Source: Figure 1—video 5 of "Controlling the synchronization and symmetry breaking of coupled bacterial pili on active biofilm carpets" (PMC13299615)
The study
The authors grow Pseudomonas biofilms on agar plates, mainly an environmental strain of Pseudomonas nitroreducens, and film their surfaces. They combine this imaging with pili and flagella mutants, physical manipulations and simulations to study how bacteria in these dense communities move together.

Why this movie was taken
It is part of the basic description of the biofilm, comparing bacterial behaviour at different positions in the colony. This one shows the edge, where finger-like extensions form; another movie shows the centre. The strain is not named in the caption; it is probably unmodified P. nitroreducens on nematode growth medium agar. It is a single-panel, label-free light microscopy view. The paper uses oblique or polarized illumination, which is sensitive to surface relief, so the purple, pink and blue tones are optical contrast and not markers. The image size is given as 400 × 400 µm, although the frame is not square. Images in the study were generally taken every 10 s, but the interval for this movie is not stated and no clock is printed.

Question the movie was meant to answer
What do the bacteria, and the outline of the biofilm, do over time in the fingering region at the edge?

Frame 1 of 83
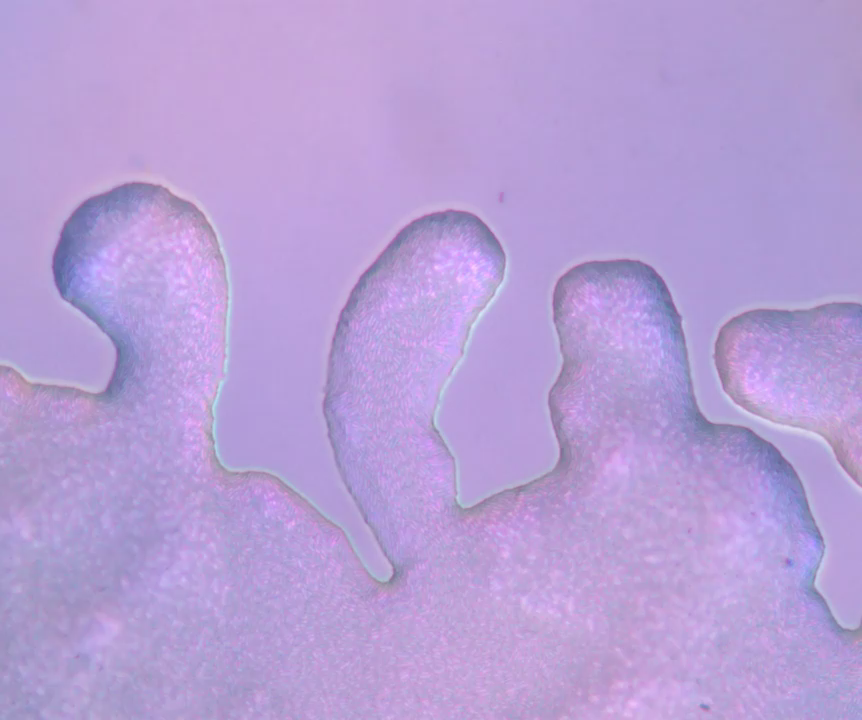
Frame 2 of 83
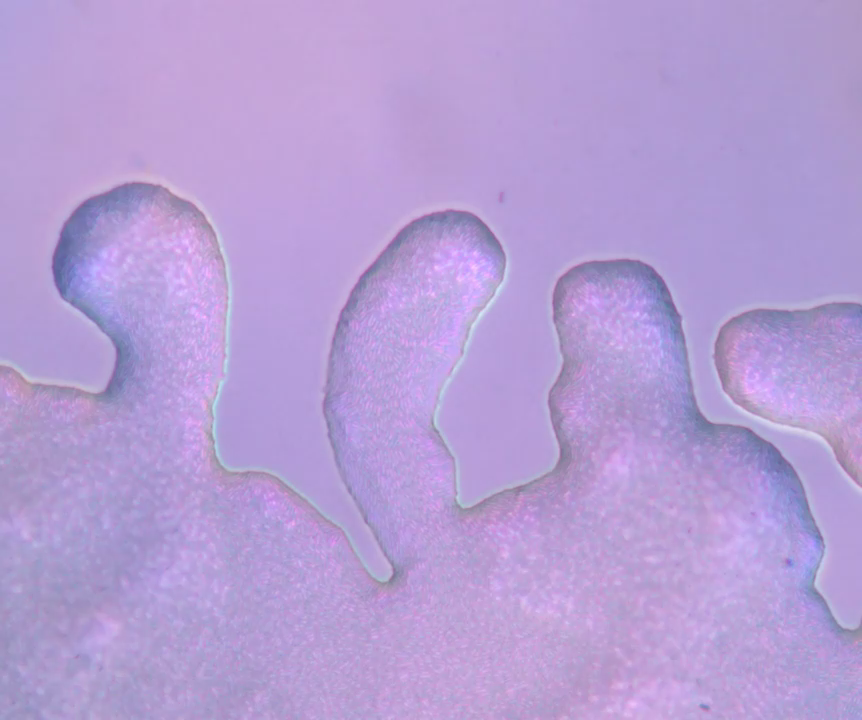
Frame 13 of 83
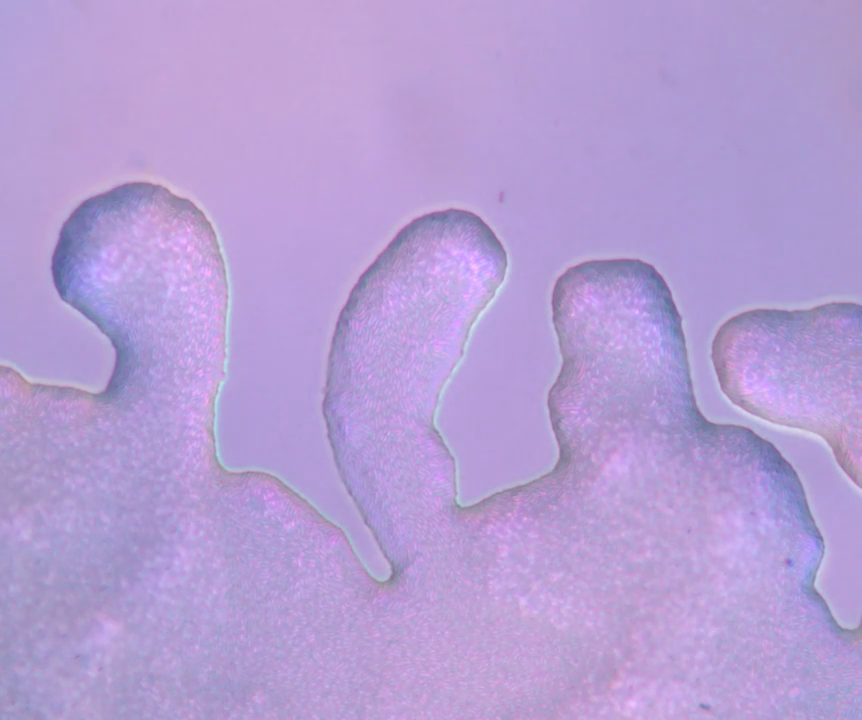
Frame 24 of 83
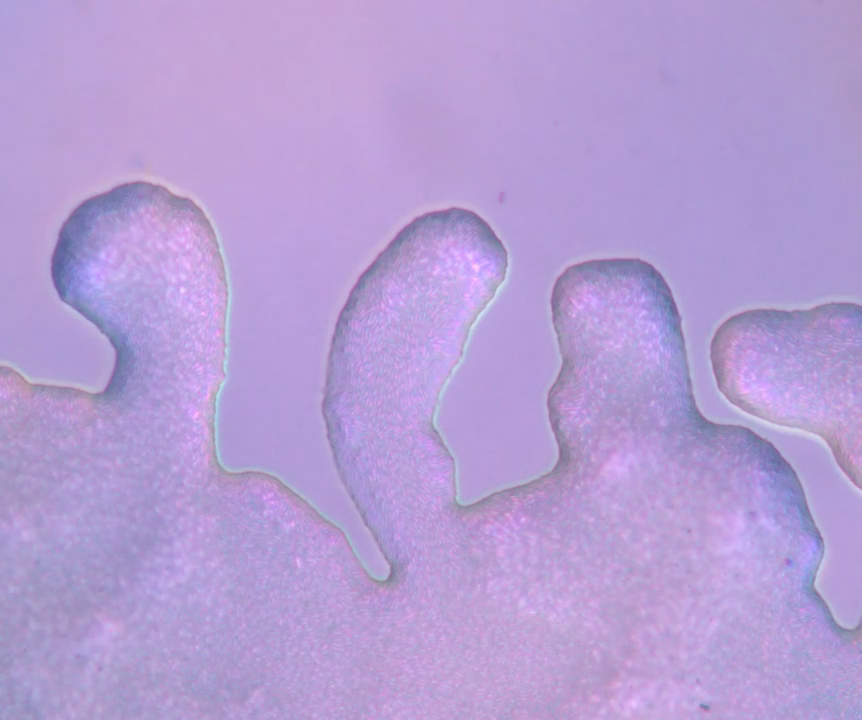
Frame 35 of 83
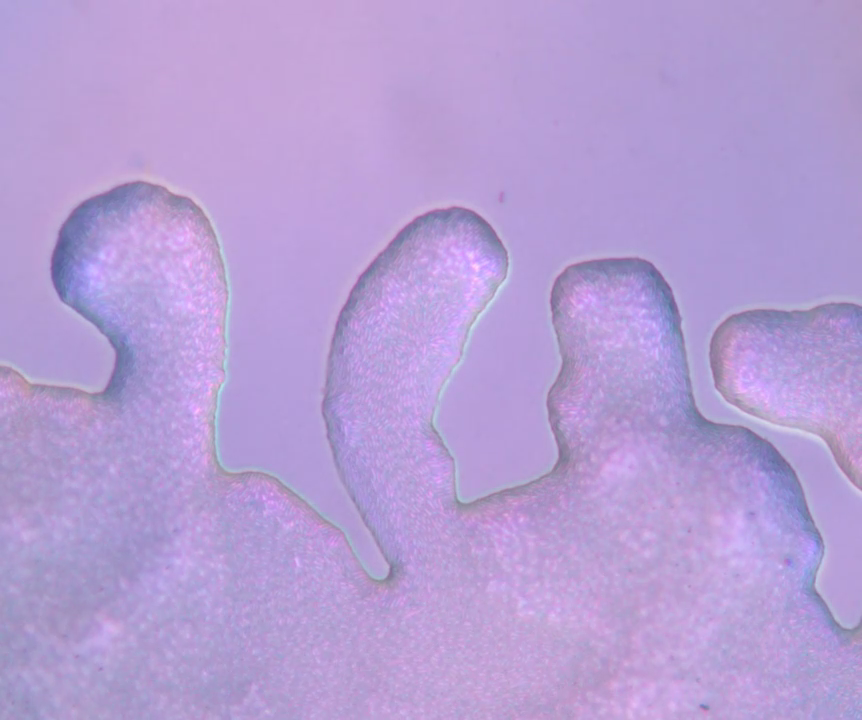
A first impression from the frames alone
Rods stream through a nearly static finger in a central lane, several times farther than the crown advances. Seen: rod texture along the mid-stem travels about 20 µm tipward (if the frame spans 400 µm), while the crown gains about 3 µm and the stem flanks hardly move. The texture slows to the margin's own speed near the tip. The area carried in (about 300 µm²) roughly equals the area the finger gains. Inference: the finger is fed as a channel with gripping walls, so it extends mostly by import from the sheet and little by local division. The background mentions fingers at the edge but no internal conveyor. Either growth pressure in the sheet funnelled into a narrow outlet or tip-biased motility could drive it.

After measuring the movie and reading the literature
Bacteria creep through two nearly still biofilm fingers
In 2 of the 4 biofilm fingers in view, a band of packed bacteria creeps toward the tip several times farther than the tip itself advances while most of the rest of the finger hardly moves; a third finger shows only a weak side band and the fourth moves almost as one block.

First, the limits. Thickness, depth of flow, division and driving force cannot be tested in this movie, and the fast lane is seen in 2 of 4 fingers, not all.

In the curved finger the observation holds. Rod texture in the stem creeps tipward 42-48 px over the movie in a band 27-39 px wide, within a stem about 112-128 px wide, while the crown gains 5-8 px. The right side is still and the left side near the base slips slightly backward. A dust speck stays within 0.9 px, and a synthetic jet is recovered with flux within 1%. The texture is really carried: tiles followed in the lane keep their own pattern for 10-11 px, longer than a rod, above chance at 3 of 4 core offsets, whereas left-flank tiles stay in place with almost unchanged pattern. By 40 frames most lane tiles are no longer recognisable, so the cells also rearrange.

The left finger has a similar but off-centre lane of 20-30 px. The third has only a weak side band with no net inflow at its base. The fourth moves as a plug, 12-16 px with a tip advance of 12-15 px. A static finger with an internal stream is therefore one behaviour among several.

The area balance is right in part. In the curved finger inflow equals the area gained from base to mid-stem, within a 10-15% error set by bare agar, but toward the tip inflow is only 65-80% of the gain. The left finger's neck is roughly balanced, but depends on where it is cut. So in plan view import supplies most of the area in these two fingers; local division could supply the shortfall or thicken the finger unseen. The 'channel with gripping walls' is weak: a full-width parabola fits poorly, and a narrow sheared band fits better. Rod alignment does not separate growth pressure, pili and surface-tension flow.

The paper states that edge bacteria are motile and flow collectively and shows this field as a still. Figure 1 and its supplements 3, 4 and 5 contain no edge velocity data. The nearest known result is the P. aeruginosa canal, one stream per colony branch formed by shear banding, but fluid and about ten thousand times faster if frames here are 10 s apart. M. smegmatis protrusions with liquid cores are a second relative. What remains new is a slow, dense version with a flux comparison, in two fingers of one movie. Lengths may be halved if the stated field width is wrong.

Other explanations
1. Drift or codec artefact: <2%. Fixed speck, static flank and synthetic jet argue against it.
2. Optical texture or wave moving without cells: about 5%. For: lane pattern is largely lost by 40 frames. Against: the same pattern is carried 10-11 px, more than a rod length, above chance at 3 of 4 core offsets; streaks are continuous. Sparse labelled cells would settle it.
3. Only a top layer slides and the balance is coincidence: about 25%. For: surface-sensitive optics, shortfall toward the tip. Against: balance at four or five cuts in one finger and roughly in another.
4. Local division drives extension: not needed for the 2-D gain at the base (4.4% of a 30,100 px² region), but it could supply the 20-35% shortfall at the tip, or thickness. Untested.
5. Directed motility of aligned rods: open. Rods align with flow in the curved lane (0.62) but little in the left finger (0.11) or sheet (0.26); shear can align rods too.
6. Plug-like advance (finger pushed as a block): wrong for the curved and left fingers, but it is what the fourth finger shows.

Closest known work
Nearest: PMC9633063 (opened), P. aeruginosa 'bacterial canals'. Same: each colony branch hosts one stream toward the edge, slow surroundings, shear-induced banding, flow stopping at the tip. Differs: fluid-filled, rhamnolipid/Marangoni-driven, about 200-450 µm/s, roughly 10^4 times faster if frames here are 10 s apart.
PMC12568390 (opened): M. smegmatis protrusions with liquid core and retained biofilm edges, lengthening without perceptible growth; liquid, cm scale.
PMC4403855 (opened): B. subtilis van Gogh bundles push loops outward; different mode.
PMC11868832 (opened): P. aeruginosa pili mutants smooth the colony edge; no in-finger flow in passages read.
PMC4928896 (not opened): M. xanthus expansion by growth, motility and EPS.
Left as new: a slow, dense-packed band in 2 of 4 P. nitroreducens fingers (strain not named in the caption), with its flux compared with area gained.

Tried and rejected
Margin-containing boxes gave a false drift of 4-6 px, rejected after the speck test. First automatic outline lay about 10 px outside the edge; replaced in a check. Left-finger cuts open to the sheet or including halo gave 2000/870 and 7/729 px²; replaced by neck cuts, so that balance depends on cut choice. Full-width parabolic profile rejected. Automated rod sizing inconsistent. Third-by-third PIV has large negative values (to -40 px at s=130, -24 at s=160), probably partly mismatches. A general claim for all fingers was rejected after measuring fingers 3 and 4. Some automatic edge picks there are wrong (e.g. 284, 695, 712 px) and were ignored.

